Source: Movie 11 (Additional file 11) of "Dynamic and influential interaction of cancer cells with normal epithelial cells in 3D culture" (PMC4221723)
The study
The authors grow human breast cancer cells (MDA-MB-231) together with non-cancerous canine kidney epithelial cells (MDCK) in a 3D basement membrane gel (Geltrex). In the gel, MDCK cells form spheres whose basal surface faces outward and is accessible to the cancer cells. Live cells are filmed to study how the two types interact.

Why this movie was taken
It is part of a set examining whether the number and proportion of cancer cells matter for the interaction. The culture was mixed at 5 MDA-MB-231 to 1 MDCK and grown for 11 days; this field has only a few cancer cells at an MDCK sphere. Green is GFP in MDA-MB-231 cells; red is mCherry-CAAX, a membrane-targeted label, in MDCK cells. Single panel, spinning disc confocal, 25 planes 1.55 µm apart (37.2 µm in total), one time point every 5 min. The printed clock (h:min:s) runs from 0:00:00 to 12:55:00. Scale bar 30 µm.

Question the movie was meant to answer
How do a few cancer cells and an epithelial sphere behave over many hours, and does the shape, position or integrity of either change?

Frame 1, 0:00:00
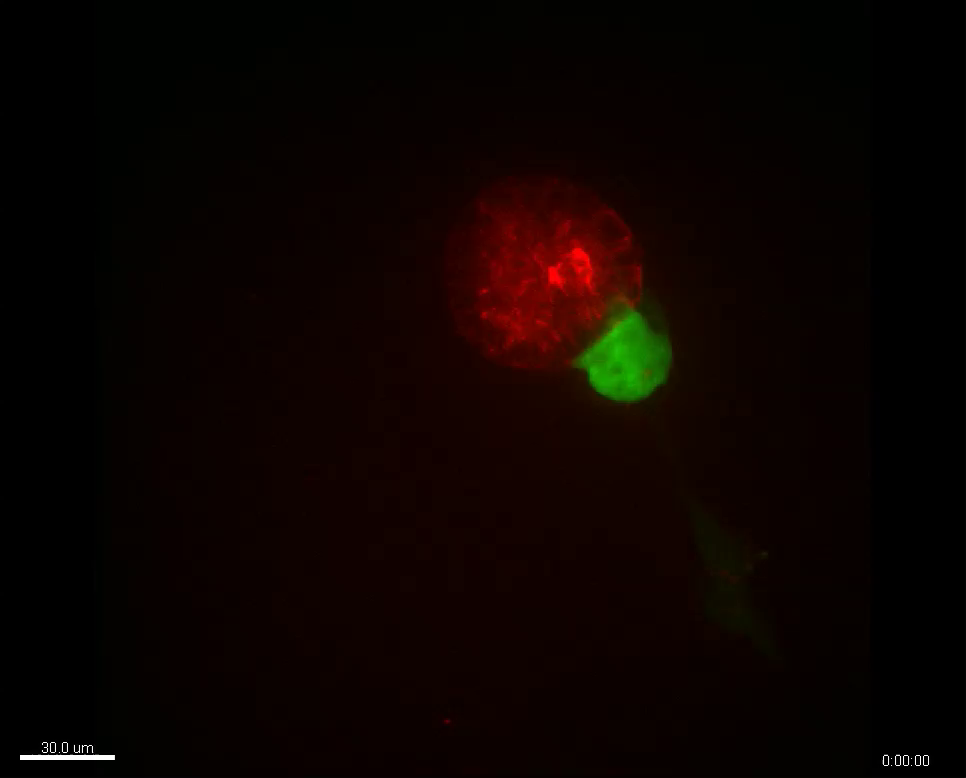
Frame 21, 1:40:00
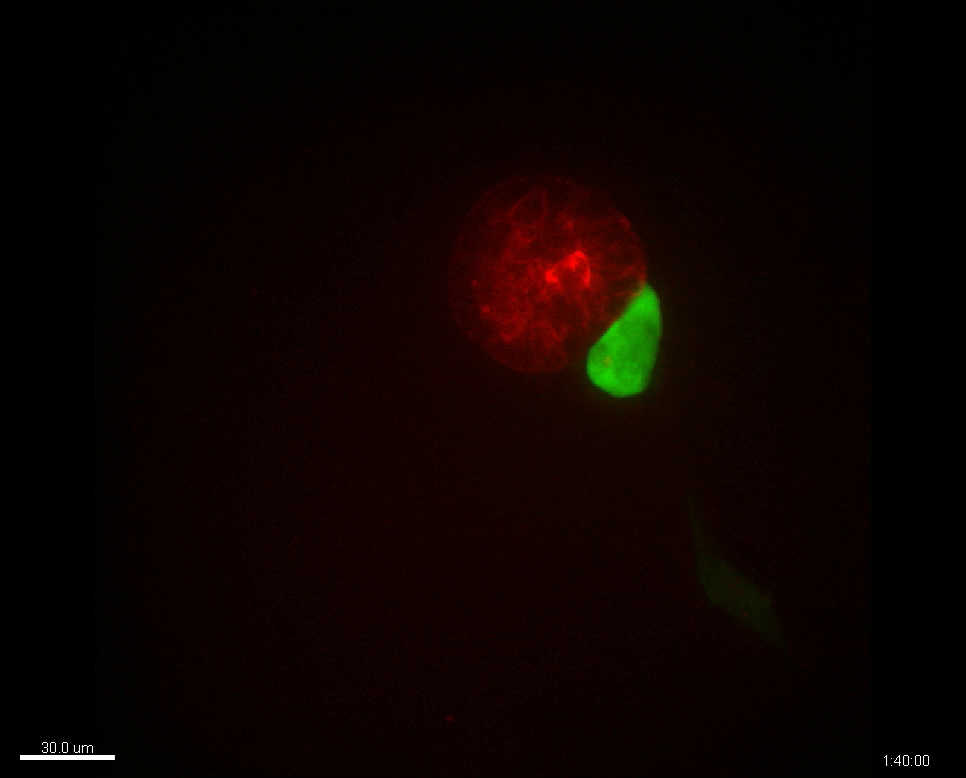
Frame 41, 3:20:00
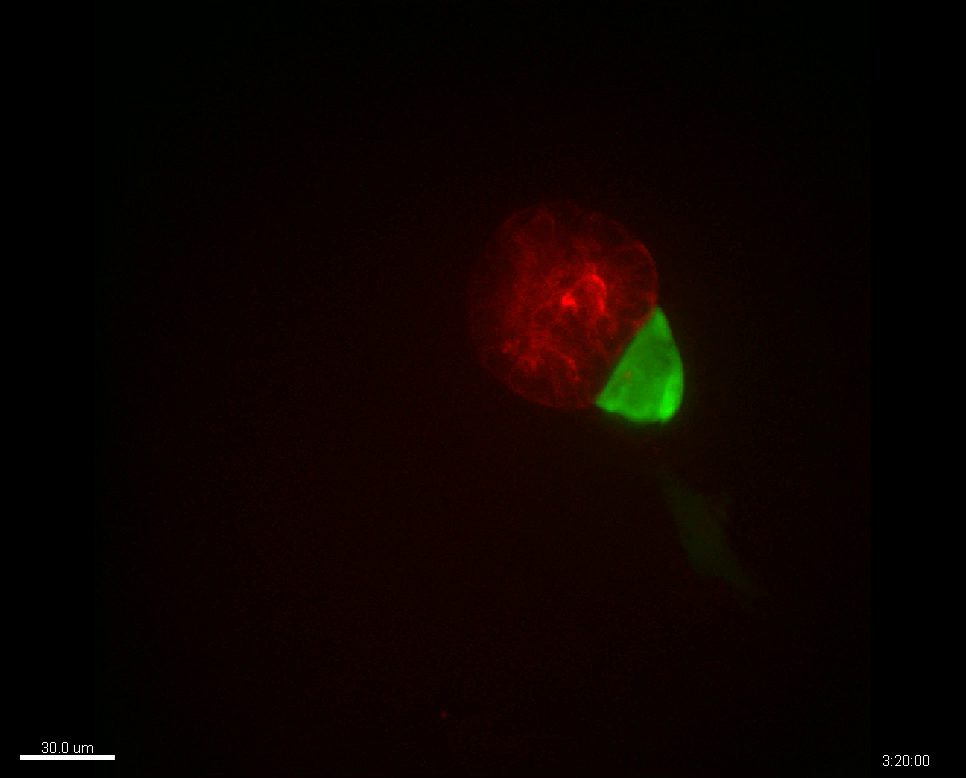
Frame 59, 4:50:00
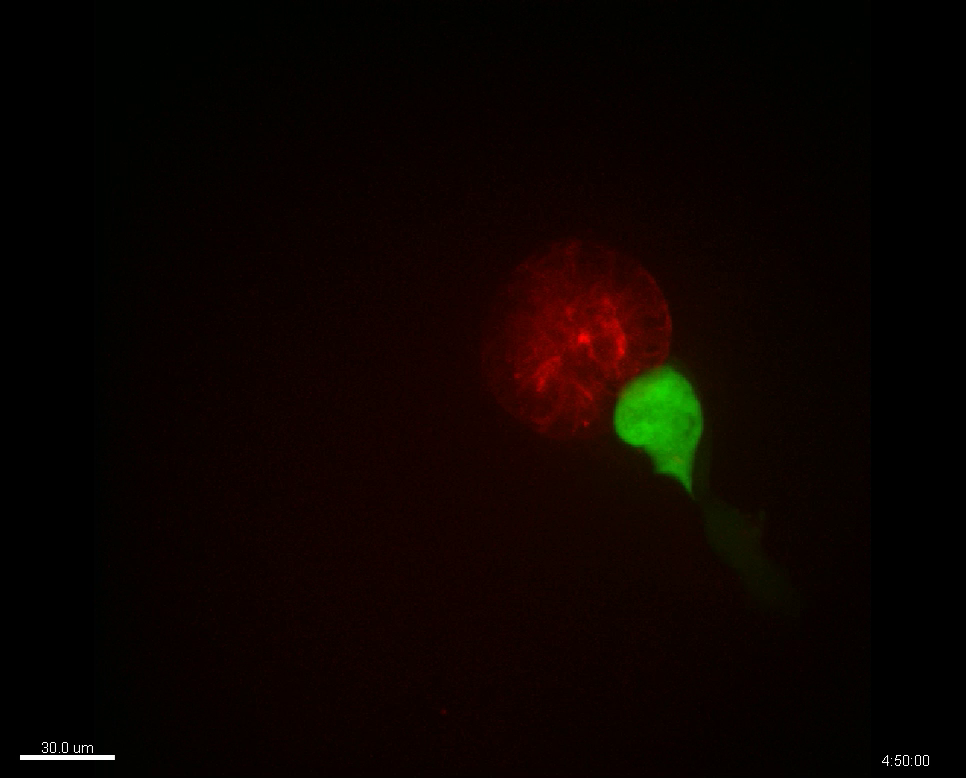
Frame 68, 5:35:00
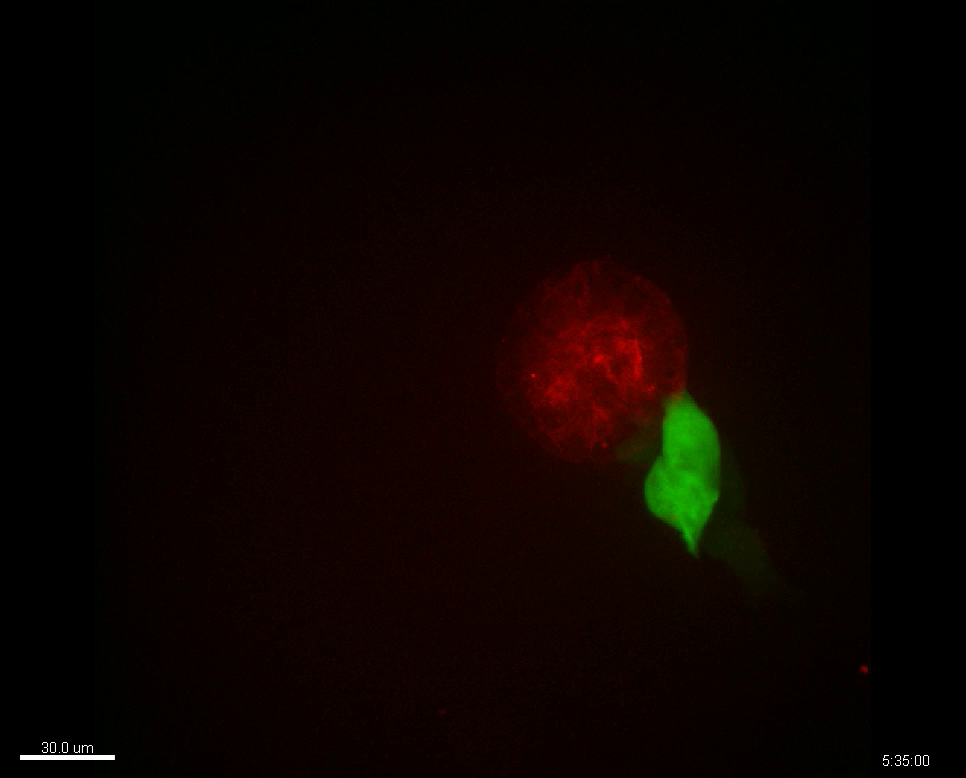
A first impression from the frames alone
Small mCherry-positive puncta appear to travel with the cancer cells. Seen: in close-up, one or more tiny orange dots lie within the bright cell in several frames through the first five hours, and faint reddish dots sit at the spindle cell's edge even though it is far from the sphere. mCherry-CAAX should be made only by MDCK cells. Inference: cancer cells may have taken up MDCK membrane by trogocytosis, vesicle uptake or phagocytosis of debris during 11 days of coculture. Overlap in projection, lysosomal autofluorescence or channel bleed-through remain possible. The notes do not discuss this.

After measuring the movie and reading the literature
Cancer cells carry small specks of neighbour membrane
Two breast cancer cells filmed in one field with a sphere of normal kidney cells carry tiny red specks that move with them for hours, most simply explained as debris from the normal cells, swallowed or stuck on, which the authors already describe from another movie.

What cannot be settled comes first: there are no z-planes, no cancer-only culture filmed in red, and no uptake event on screen. Whether the specks are inside the cells, and how they got there, is untested.

The red dots themselves are real, in 2 cancer cells of this one movie. The brightest cancer cell usually carries one spot about 2 µm across, found in 48 of the first 63 frames by a detector that returned no equally large negative peak. Most missing frames are ones in which the spot nears the edge of the red sphere. It is detected again in most frames to about 92, then only sporadically, and is not seen when the cell breaks up. In frames 1-92, all 61 strong red maxima fell inside the cell and none in a larger surrounding ring. The spot's steps follow the cell's centroid (r = 0.74) more closely than the sphere's (r = 0.50), though both exceed shuffled data. For about an hour it is more than 20 µm outside the sphere edge, so sphere signal lying over the cell cannot account for it. The dimmer spindle cell holds fainter puncta in 62 of 63 frames, against 7 of 63 in a shifted control area; they lie over the cell body, not just its margin.

The green channel has no consistent matching spot, which argues against bleed-through. The thin red outline along the bright cell is a compression artefact, since monoculture shows the same edges.

The best explanation, an inference, is that these cells carry mCherry-labelled material shed by kidney cells. A loose red speck lies in the same gel, and in Movie 9 red particles lie around and over cancer cells. Against it, Movies 5 and 10 show no obvious spots in the frames viewed. That also weakens autofluorescence, without excluding it, because display scaling differs. Debris stuck to the surface remains possible. In a few early frames the spot sits on the boundary with a dim neighbouring cancer cell.

The source paper already reports the phenomenon: mCherry vesicles of MDCK origin in MDA-MB-231 cytoplasm, shown in Figure 3E and Movie 9, and linked to multi-vesicular bodies in Figure 4G. For Movie 11 it discusses contact and the cancer cells breaking up, not these specks. The one addition is red material in a field where few cancer cells sit beside an intact sphere, and after 11 days it could have come from elsewhere. Related transfer is known between other cell pairs. This is a sound observation of low novelty.

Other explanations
1. Debris stuck to the outside of the cancer cell: about 0.2. Fits a punctum often only 2-7 µm inside the outline; not excluded without z-planes.
2. Red autofluorescence (lysosome or lipofuscin): about 0.2. For: no red-channel monoculture in the movies I opened. Against: no obvious puncta in the lone MDA-MB-231 cell of Movie 10 or the strand cells of Movie 5 in later frames, though display scaling differs; no consistent green bump.
3. GFP bleed-through: under 0.03. Red is flat or darker where GFP is brightest, and the puncta do not follow green.
4. Codec or chroma artefact: under 0.03 for the puncta. It does explain the thin red arcs on the bright cell's outer edge; the same arcs appear at green edges in monoculture Movie 1.
5. Sphere signal overlapping in projection: under 0.05 for frames 56-68 and for the spindle cell; possible when the cell lies against the sphere.
Separate question, which cell carries it: about 0.1 that the punctum belongs to the dim neighbouring cancer cell. In frames 6-12 it sits on the bright/dim boundary, but over 92 frames it stays with the bright cell.

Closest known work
PMC4221723 (the source, opened) is the nearest: same cell pair, label, gel and claim, shown where cancer cells surround and destroy the MDCK mass. Left as new: only that red puncta are also present in 2 cancer cells in a field with few cancer cells and an intact sphere.
PMC7809201 (opened, passages): MDA-MB-231 with MCF10A in direct co-culture, live imaging of vesicle exchange; the transfer shown is mainly cancer to normal cell, with 1-2% of cells showing mixed fluorescence. Opposite main direction.
PMC11967428 (opened, passages): triple-negative breast cancer cells acquire T-cell CD45 by trogocytosis, found inside and on the membrane. Different donor cell.
PMC6695441 (opened, passages): non-professional phagocytosis by normal tissue cells, noting that cancer cells also do it. General mechanism.
PMC3409234 (abstract opening only): breast cancer cells engulf neighbours. Whole cells, not puncta.

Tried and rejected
Codec noise: negative peaks of equal size, none found. Ring around the cell: no maxima. Shifted control mask for the spindle cell: few. Bleed-through: no green match. Red outline of the bright cell as transferred membrane: rejected, codec edge also seen in monoculture. Cross-movie dot density: set aside, because thresholds and pixel calibration differ, scale was not set for two movies, and codec edges count as hits in monoculture. Its low counts in the main movie come from a stricter threshold and a different mask. A first speck search before frame 77 hit image-edge and cell noise and was not used. Linking the punctum to the cell's later break-up: untestable with one cell, and none is visible in the fragments.

